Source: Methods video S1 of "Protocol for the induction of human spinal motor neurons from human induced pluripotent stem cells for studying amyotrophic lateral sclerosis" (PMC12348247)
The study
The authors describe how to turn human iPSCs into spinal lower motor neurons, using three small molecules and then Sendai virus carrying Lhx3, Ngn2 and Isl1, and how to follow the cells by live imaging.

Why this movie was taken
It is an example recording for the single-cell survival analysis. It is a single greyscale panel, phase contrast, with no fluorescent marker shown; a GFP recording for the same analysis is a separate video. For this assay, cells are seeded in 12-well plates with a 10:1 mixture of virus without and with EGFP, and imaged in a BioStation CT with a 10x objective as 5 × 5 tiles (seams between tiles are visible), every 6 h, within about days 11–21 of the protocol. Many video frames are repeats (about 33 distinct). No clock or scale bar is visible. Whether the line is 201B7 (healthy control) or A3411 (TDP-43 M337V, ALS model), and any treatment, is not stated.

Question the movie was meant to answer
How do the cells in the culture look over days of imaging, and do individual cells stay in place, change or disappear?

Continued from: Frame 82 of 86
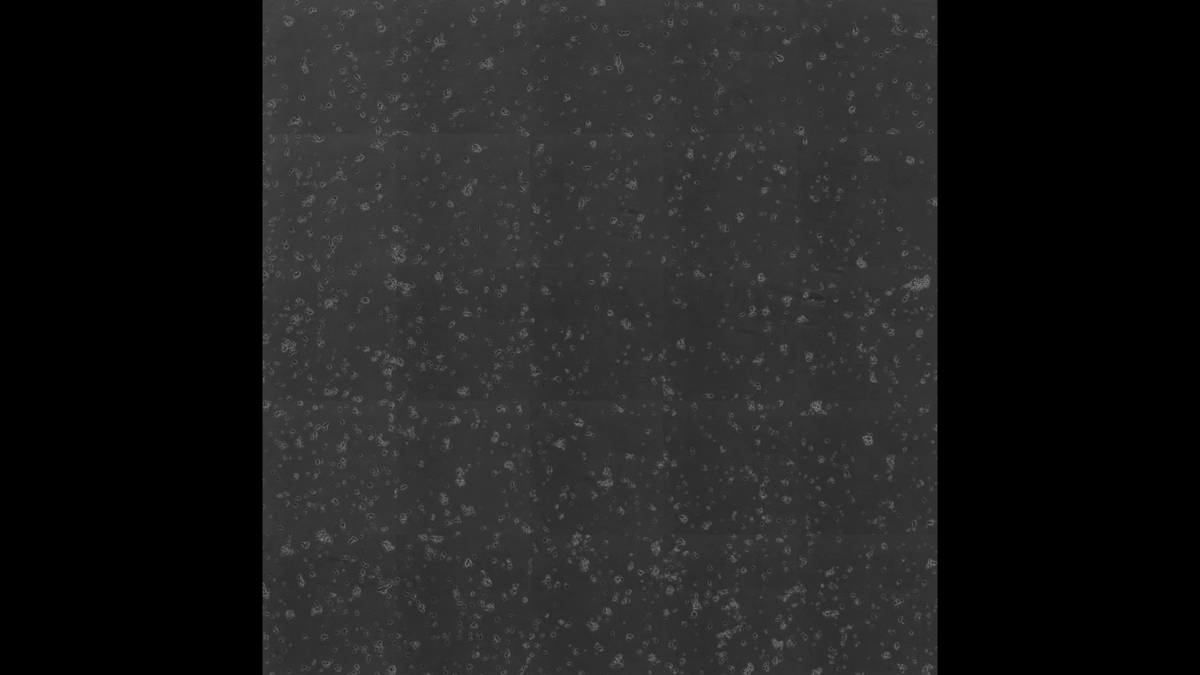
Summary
Reprogramming factors push human iPSCs toward young neurons that, in other work, no longer divide, although conversion can be incomplete (PMC5363292). Grip on the substrate, adhesion between cells and probably neurite tension set where they sit.

The video holds 20 distinct images, so at 6 h steps it spans about 114 h, nearly 5 days. At the start, cells were mostly single or in small groups, many flat or spindle-shaped. Over the first 30 h (frames 1–22), neighbours re-sorted heavily, and a chain of somata formed and broke up. By about 54 h (frame 42), most bodies could be matched between images. The dense edge clump shrank to about half its first area by 72 h (frame 52), then kept its wedge shape. A field-wide shift in one step also came at 72 h, probably from a medium change. From then to 114 h (frame 82), most bodies stayed put while loose neighbours joined into clumps.

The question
The cells look sparse and partly spindle-shaped at first (frame 1), then more compact and locally clustered (frames 42–82). Early on, many do not stay in place: only about 62% of bodies at frame 1 have one nearby at frame 14, where chance gives about 30%. Later most do: 86% between frames 65 and 82.

Disappearance cannot be read from phase contrast alone. Detected bodies fall by only about 14%, mostly before frame 22, and merging accounts for an unknown part. In the companion EGFP recording of the same field, brightly labelled somata fall steadily from about 410 to 170, with no sudden wave. Typical losses are abrupt, within one step, and about half leave a phase-contrast body in place. Abrupt loss marks membrane rupture at death in other work (PMC6494885), so many neurons probably die while their bodies remain. Reduced expression or bleaching may add to the decline, and some labelled cells merely move. Cell line and treatment are unstated, so nothing here bears on TDP-43.

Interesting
1. Phase-contrast bodies outlast the EGFP signal (frames 22–82). I am confident of the mismatch and fairly confident that death explains much of it. Test: add propidium iodide or a caspase reporter, and ask whether dye entry coincides with the loss of EGFP.

2. Flat, phase-dark cells fall by almost half by frame 22 and cells become rounder and brighter. They could be migrating neurons that settled, cells losing grip, or cells becoming unhealthy. I am fairly sure of the trend, unsure of the cause. Test: track EGFP cells, then stain for TUBB3, HB9 and SOX2, with a death dye.

3. Positions become more stable with time, apart from the shift at frame 52. Neurite networks and adhesion may lock somata in place, but attached dead bodies would also stop moving. Confidence in the trend is high, in the cause low. Test: compare displacement of EGFP-positive and dye-positive cells, and record feeding times.

4. One ball-shaped cluster stretched into a lens and rounded up again (frames 31–48), then stayed round; its neighbour changed axis repeatedly as cells joined and left. Fluctuating tension is a guess. Test: image every few minutes, cut neurites by laser, or inhibit myosin II with blebbistatin.

